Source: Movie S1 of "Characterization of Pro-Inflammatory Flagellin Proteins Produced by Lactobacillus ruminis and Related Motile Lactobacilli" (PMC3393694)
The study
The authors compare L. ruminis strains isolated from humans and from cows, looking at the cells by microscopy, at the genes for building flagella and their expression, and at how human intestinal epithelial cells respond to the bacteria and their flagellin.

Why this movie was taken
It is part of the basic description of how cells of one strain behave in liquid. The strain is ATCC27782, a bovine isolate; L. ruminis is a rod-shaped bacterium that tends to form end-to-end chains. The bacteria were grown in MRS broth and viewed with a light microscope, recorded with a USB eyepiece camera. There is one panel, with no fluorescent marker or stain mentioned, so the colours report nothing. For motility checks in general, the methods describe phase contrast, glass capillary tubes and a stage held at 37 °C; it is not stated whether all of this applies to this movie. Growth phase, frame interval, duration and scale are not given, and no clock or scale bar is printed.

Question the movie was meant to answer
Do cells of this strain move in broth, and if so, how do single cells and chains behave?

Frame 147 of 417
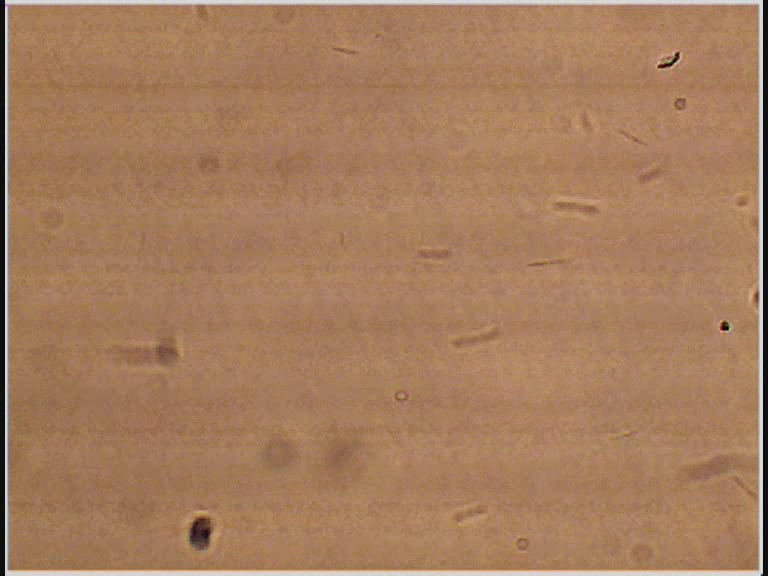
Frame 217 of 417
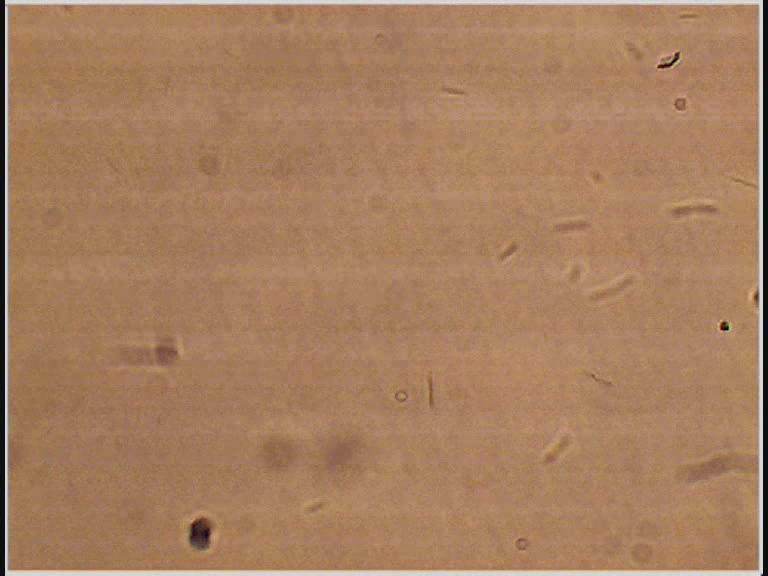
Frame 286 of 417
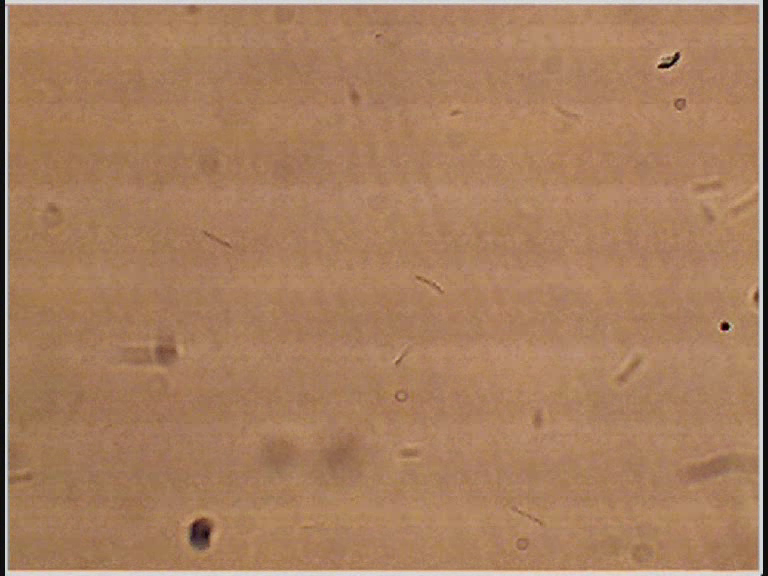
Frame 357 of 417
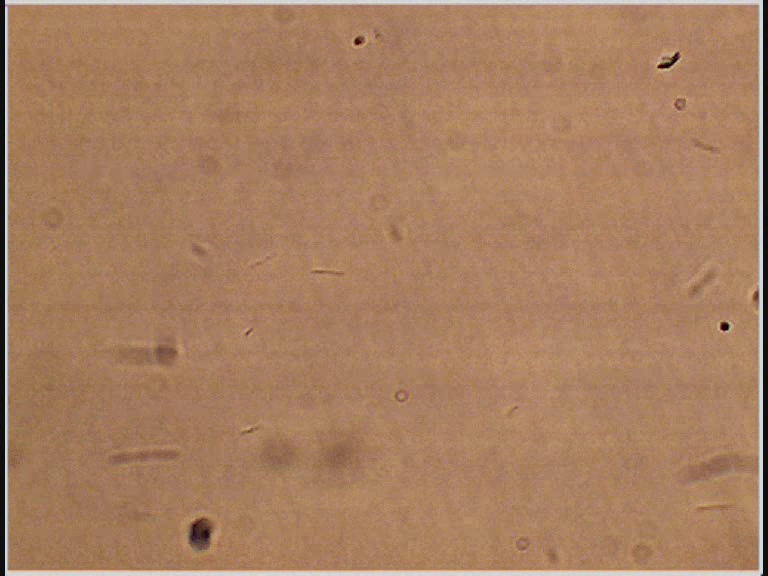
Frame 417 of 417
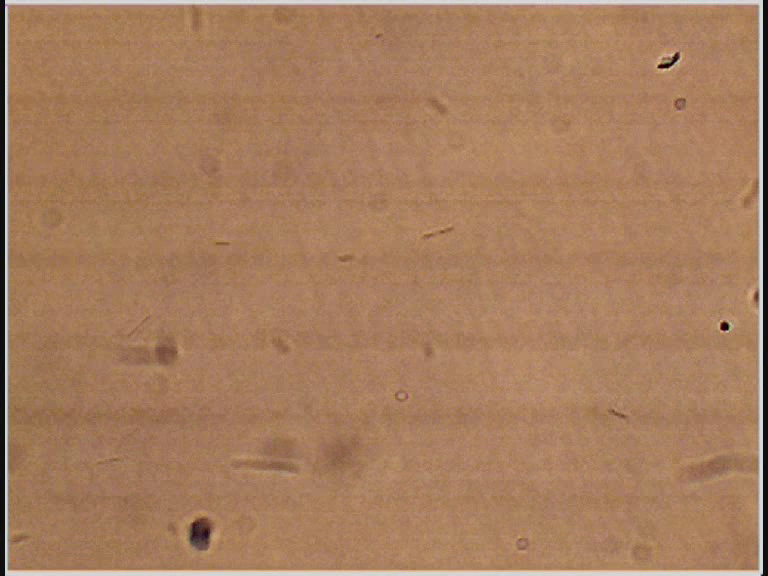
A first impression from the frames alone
The cell that upends seems to pitch in and out of the plane along its whole path, so the upending may be an extreme of a repeated motion. Followed back through the sheets, the rod that upends near frame 357 appears continuous with a compact body that entered near frame 147. Along this path it looks like a spot (about 155-179), an elongated body (about 203), a spot again (about 226-238), a thin rod (about 262-333), then a nearly end-on dark spot (357). It then lies down and leaves on a heading well over a right angle from its approach. The notes treated the upending as a single event near the speck. Repeated foreshortening with continued progress would fit a wide precession of a body driven by an off-axis flagellum, or a helical path in depth. The final stop could then be a pole catching on glass during one pitch. Alternatives are a tumble from motor switching, Brownian turning, or focus effects, since focus was adjusted near frame 262. The link between sampled frames is by eye.

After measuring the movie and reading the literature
Wobbling swimmer is not the upended bacterium
One short bacterium rocks from side to side as it swims across the movie, but it is a separate cell from the longer rod that entered from the top edge and turned end-on beside it.

The proposed link fails. The first reader traced the rod that stands on end near frame 357 back to a compact body that came in at the right near frame 147, and read the upending as the extreme of a repeated pitch. The early path is right: the compact body can be followed through consecutive unique frames and as one automatic track, frames 151-371.

The end of the path belongs to another cell. From about frame 326 a longer rod enters from the top edge, and both are in view for some 50 frames. The long rod goes left of the fixed speck, turns end-on in frames 355-368, lies down and leaves to the lower right. The short cell passes over the speck and out of the top at the same time. This is the reader's own test for refutation, met in the single upending event. Whether the long rod pitched before it upended cannot be tested: its length dips in a few frames, but too few frames are available.

The short cell's change from spot to rod is mainly sharpening. Its median length stays at 11-13 pixels while its width falls from about 8 to 4. A weak length period appears in one window and is gone in the later one.

The short cell does rock. Its angle swings by 27° rms about its heading, against 3-7° for rigid rods planted in the same frames and 11-13° for four other compact cells. The period is near 7 file frames in each of five segments; random turning of matched size seldom gives this, and the camera signal has no such period. Slow capture allows a faster alias.

How general this is: 1 of 41 moving tracks, and 1 of 6 moving short cells. A second short cell swings nearly as much but without a period, and four do not. The apparent fall of wobble with cell length is mostly an effect of shape on angle error.

The cause is untested. Thrust off the body axis is likely: the strain is flagellate, related bovine strains carry one or two flagella, and off-axis bundles cause wobble elsewhere. But no filament is seen, and length does not change with tilt as a cone would require, so precession is inferred only. Movie S2 has no runs to compare.

The paper says only that cells and chains move (figures). Wobble in swimming bacteria is well known; this is one ordinary instance in a little-studied species.

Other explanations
1. Same cell upends (first reader): excluded, both in the same frames; under 2%.
2. Pitching in and out of the plane along the short cell's path: not supported; lasting shape change is in width, and darkness has no period. Some pitch within a cone is not excluded (about 20-25%), since the length test has small groups (10 and 18) and a weak length period exists in one window.
3. Repeated pitching in the upending rod before it upends: not shown, not fully excluded. Measured length dips to 13-14 px in frames 331, 342, 347 and 352, among values of 18-24 (frame 345 is a tracker error); it is in view for too few unique frames (about 14) to test a period.
4. Focus change alone: accounts for the blurred-spot-to-rod impression, not for the angle swing. Not whole-field only: another cell stays 7.6-8.6 px wide, though one more (track 45) also narrowed late.
5. Angle noise: planted rods and other compact cells give 3-13°.
6. Brownian turning: matched random walks rarely give this power or agreement; under 5%.
7. Shared camera or codec artefact: frame-difference series has little power at 7.4 frames (0.01); angle correlation with 24 overlapping tracks has median -0.02 (range -0.38 to 0.60). Against: 3 of 35 tracks (this cell included) pass p<0.05 at 7.4 frames, which is near chance, and one overlap reaches 0.60. Under 5%.
8. Cause of the upending (motor switch, pole on glass, contact with speck or short cell): cannot be told from one event.

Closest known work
Nearest: PMC7940165 (passages opened): simulated B. subtilis-like cells; wobbling is precession of the long body axis about the swimming direction, mean 21° for one- and two-bundle swimmers, 42° for others. Same kind of motion; differs in being simulation, in species, and in expecting more wobble in long cells than in E. coli. Left as new: only one measured instance in L. ruminis.
PMC6126814 (passages opened): Salmonella; the bundle pushes the body off axis and causes wobble; population measure.
PMC5435708 (passages opened): E. coli of varied length; wobble is smoothed out.
PMC4393605 (passages opened): L. ruminis bovine strains with 1-2 flagella per cell; no wobble in passages searched.
PMC4802830 (passages opened): L. agilis motility; no wobble in passages searched.

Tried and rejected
Same-cell link: rejected by seeing both cells. Pitch from length and darkness: darkness has no period; length has one only in 200-262 and 200-348, not later. Cone against planar rocking by length: no difference. Period in the second wobbling cell: not significant (p=0.33). Three other cells have formal periods of 4.8, 6.4 and 12.1 frames with p<0.002 but only 12-13° rms; so a small p alone does not mark wobble. Wobble against length: mostly confounded with aspect ratio. S2 as control: no runs there. Tests that cannot be run: flagella imaging, faster frame rate, depth tracking, a non-motile swimmer-sized control in the same field, speeds in µm/s or Hz (no scale or clock). Frame 345 of the upending rod's track is an error.

